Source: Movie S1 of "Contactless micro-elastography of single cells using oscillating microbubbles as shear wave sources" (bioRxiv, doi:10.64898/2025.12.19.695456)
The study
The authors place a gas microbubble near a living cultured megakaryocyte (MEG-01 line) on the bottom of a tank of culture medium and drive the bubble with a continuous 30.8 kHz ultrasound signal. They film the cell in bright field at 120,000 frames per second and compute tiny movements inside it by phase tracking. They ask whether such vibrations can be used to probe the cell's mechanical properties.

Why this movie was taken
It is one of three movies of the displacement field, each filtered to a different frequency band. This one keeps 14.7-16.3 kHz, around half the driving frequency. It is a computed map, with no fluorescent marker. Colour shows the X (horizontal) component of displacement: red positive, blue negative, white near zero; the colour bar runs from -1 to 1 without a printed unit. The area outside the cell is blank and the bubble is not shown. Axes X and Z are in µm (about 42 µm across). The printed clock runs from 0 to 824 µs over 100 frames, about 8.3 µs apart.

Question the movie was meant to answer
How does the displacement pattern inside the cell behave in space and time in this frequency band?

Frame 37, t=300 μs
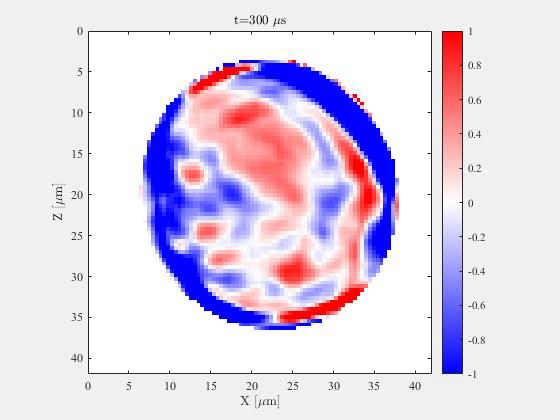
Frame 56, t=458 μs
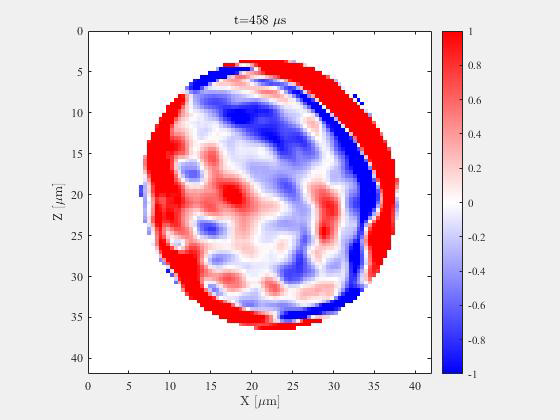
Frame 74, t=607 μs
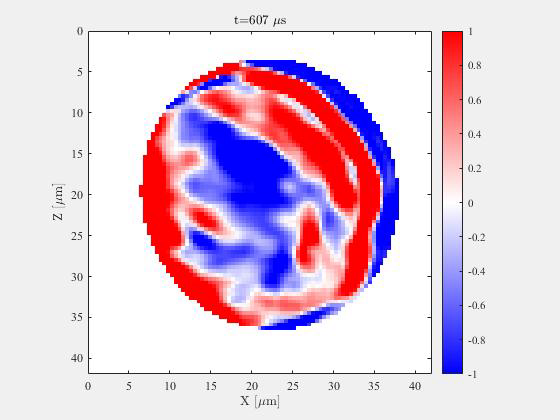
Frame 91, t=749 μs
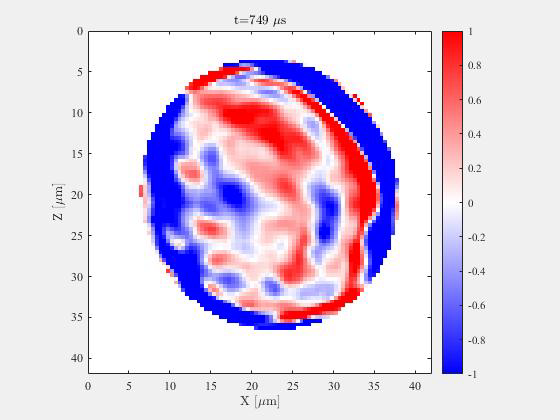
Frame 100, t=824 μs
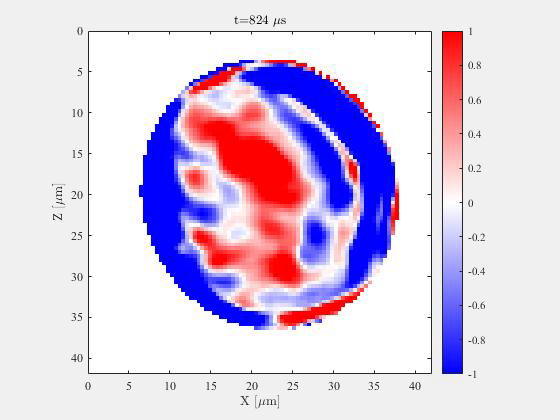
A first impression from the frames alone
The weak seam ends in a small island that moves opposite to the cytoplasm on both sides. The notes call the seam weak or poorly tracked. In the close-ups its high-Z end holds a sliver about 1-2 µm wide whose sign opposes both the rim layer and the inner arc: positive between negative sides in frames 23, 46, 54, 77, 85 and 100, negative between positive sides in frames 26, 34, 49, 57, 80 and 88. Low tracking contrast alone should give noise or near-zero values, not a repeated, phase-locked reversal. The cell may have a thin structure there that slips or bends against its neighbours (a fold, a cleft, an organelle edge or a nuclear envelope segment, all guesses). The island may instead be an optical fringe whose contrast inverts as the structure rocks through focus.

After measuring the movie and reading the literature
Sliver near the cell edge moves late
In the one cell filmed while a nearby bubble shook it, a small sliver of the motion map that seemed to move against both its neighbours in fact follows them about a quarter of a cycle late, and whether that is real motion or an imaging effect cannot be told from this movie.

What could not be tested comes first: there are no raw frames, no tracking-confidence map and no second cell, so the cause of this feature is open. Everything below concerns one patch in one cell.

When a bubble shakes this megakaryocyte, the 15 kHz map shows, inside the right flank, a thin weak line between a strong rim band and a strong inner arc. The first reader saw a sliver at the upper end of this line whose colour opposes both sides. It is there in all 12 named frames. A good sinusoid fit is no proof in a filtered movie, so I compared it with noise in the same band: noise did as well in 0.05% of 4,000 trials. In the first 30 frames the fit is poorer and the phase drifts.

It is not opposite motion. The sliver lags the arc by about 100 degrees and the rim by 80 to 117, depending on where in the rim one measures. It opposes both sides in 59 of 100 frames and agrees with both in 36. Colour clipping makes the sides look as weak as the sliver, though they are two to four times larger.

Phase changes smoothly across the line and turns round at the sliver. There the motion shared with the neighbours is about zero, leaving an out-of-step remainder. A slip plane would be expected to give a step (inference).

At 31 and 46 kHz the weak line is within one µm of the same place in 7 of 7 neighbouring rows, but the lagging sliver is absent in both. A fixed line hints at structure or image texture. Yet 26 of 74 other weak points also coincide, and the rows are not independent, so the hint is modest. Brightness changes can yield quarter-cycle patches in a toy tracker that was fed such a change; defocus rarely does. I favour tracking leakage at about 40%, interference at 25% and a real lagging structure at 20%.

The sliver is not unique: 26 patches pass the same test. It is already plotted, without comment, in Fig. 3F. Fig. 3G has a streak of raised speed nearby, but my own phase map does not reproduce it. All other figures and supplements show nothing more on it. Related errors at weak-signal points are known in phase-based OCT. Sizes in µm are unsafe, since the paper's scales for this cell differ up to 2.7-fold. The result is mostly a caution about reading opposed colours as opposed motion.

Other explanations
(1) Low-contrast noise: under 3%. Band-matched noise reproduces both fits in 0.05% of 4,000 trials; 35 sampled island pixels agree in phase within about -13 to +23 deg (5th-95th percentile), but they are smoothed and neighbouring, so not independent. (2) Pure sign flip (reversed fringe, mistracked rigid motion): about 5%. Predicts 0 or 180 deg; toy rigid motion put 0% of pixels at 70-120 deg, measured 80-117. (3) Brightness or defocus leaking into the phase tracker: about 40%, untested on real frames. Toy brightness modulation put 11-58% of pixels at 70-120 deg, but toy defocus only 1-10%, which counts against the first reader's focus version. (4) Thin structure that lags (fold, envelope edge, organelle): about 20%. For: fixed line. Against: continuous phase rather than a step, no island at 31 or 46 kHz, no seam in Fig. 2C. (5) Interference of waves from rim and interior without local structure: about 25%. For: phase slopes converge, and 35% of other minima also coincide across bands. Against: the fixed line. (6) Display clipping and frame choice: create the look of antiphase, not the island, which is unclipped and plotted in Fig. 3F. Remainder, about 7%: anything else.

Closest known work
Nearest: the source preprint itself, which plots the sliver in Fig. 3F without comment; what is left as new is only its description as a quarter-cycle lag on a weak line, in one cell. Nearest other paper: PMC13677722 (opened, selected passages): in phase-sensitive OCT, phase difference is not proportional to displacement near dark speckles even without noise. Same: systematic phase-tracking error at weak-signal points. Differs: coherent OCT, quasi-static, no temporal lag. PMC5409160 (opened, selected passages): reflected shear waves at stiffness interfaces bias local wave speed; ultrasound, not cells. PMC13690292 (opened, selected passages): multikilohertz optical microelastography of spheroids, removes counter-propagating reflections by directional filtering; no sub-cellular phase island in passages read. PMC13631199 (opened, selected passages): MR elastography maps slip interfaces as displacement discontinuities; here phase is continuous. PMC10565720 (opened, selected passages): strain in a cell beside a microbubble by image correlation; no phase map in passages read. The oocyte micro-elastography papers cited by the source (refs 14, 15) were not returned by searches and were not checked.

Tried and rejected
Noise: rejected, but only after band-matched simulation; my first reliance on R2 alone was too strong. Antiphase slip: rejected, lag is 80-117 deg. Uniqueness: rejected; the same test (phase >60 deg off a 2-µm ring) flags 26 patches in the cell, 15 with at least 3 grid points. Same island in other bands: rejected; at 31 kHz the site is a near-zero minimum (0.17) 35-49 deg off its sides, and at Z 18 nominally opposite with amplitude only 0.06; at 46 kHz there is a phase ramp, intermediate between the sides. Measurements against my reading: weak-line coincidence is common elsewhere too (26 of 74), and log amplitude correlates across bands over the whole map (0.62 and 0.57), so it is not special to this seam; outside Z 14-20 the line no longer coincides in all bands (at Z 21-22 no 46 kHz minimum nearby); my phase-speed map does not closely reproduce Fig. 3G, and at the island centre it gives 0.09-0.13 m/s, no raised speed, so the link to the streak is weak; toy defocus rarely gives quadrature; early frames fit poorly (R2 0.75). Fitted amplitudes above 1 are extrapolated and depend on sampling (X 34, Z 17: 3.88 in a check, 1.70).

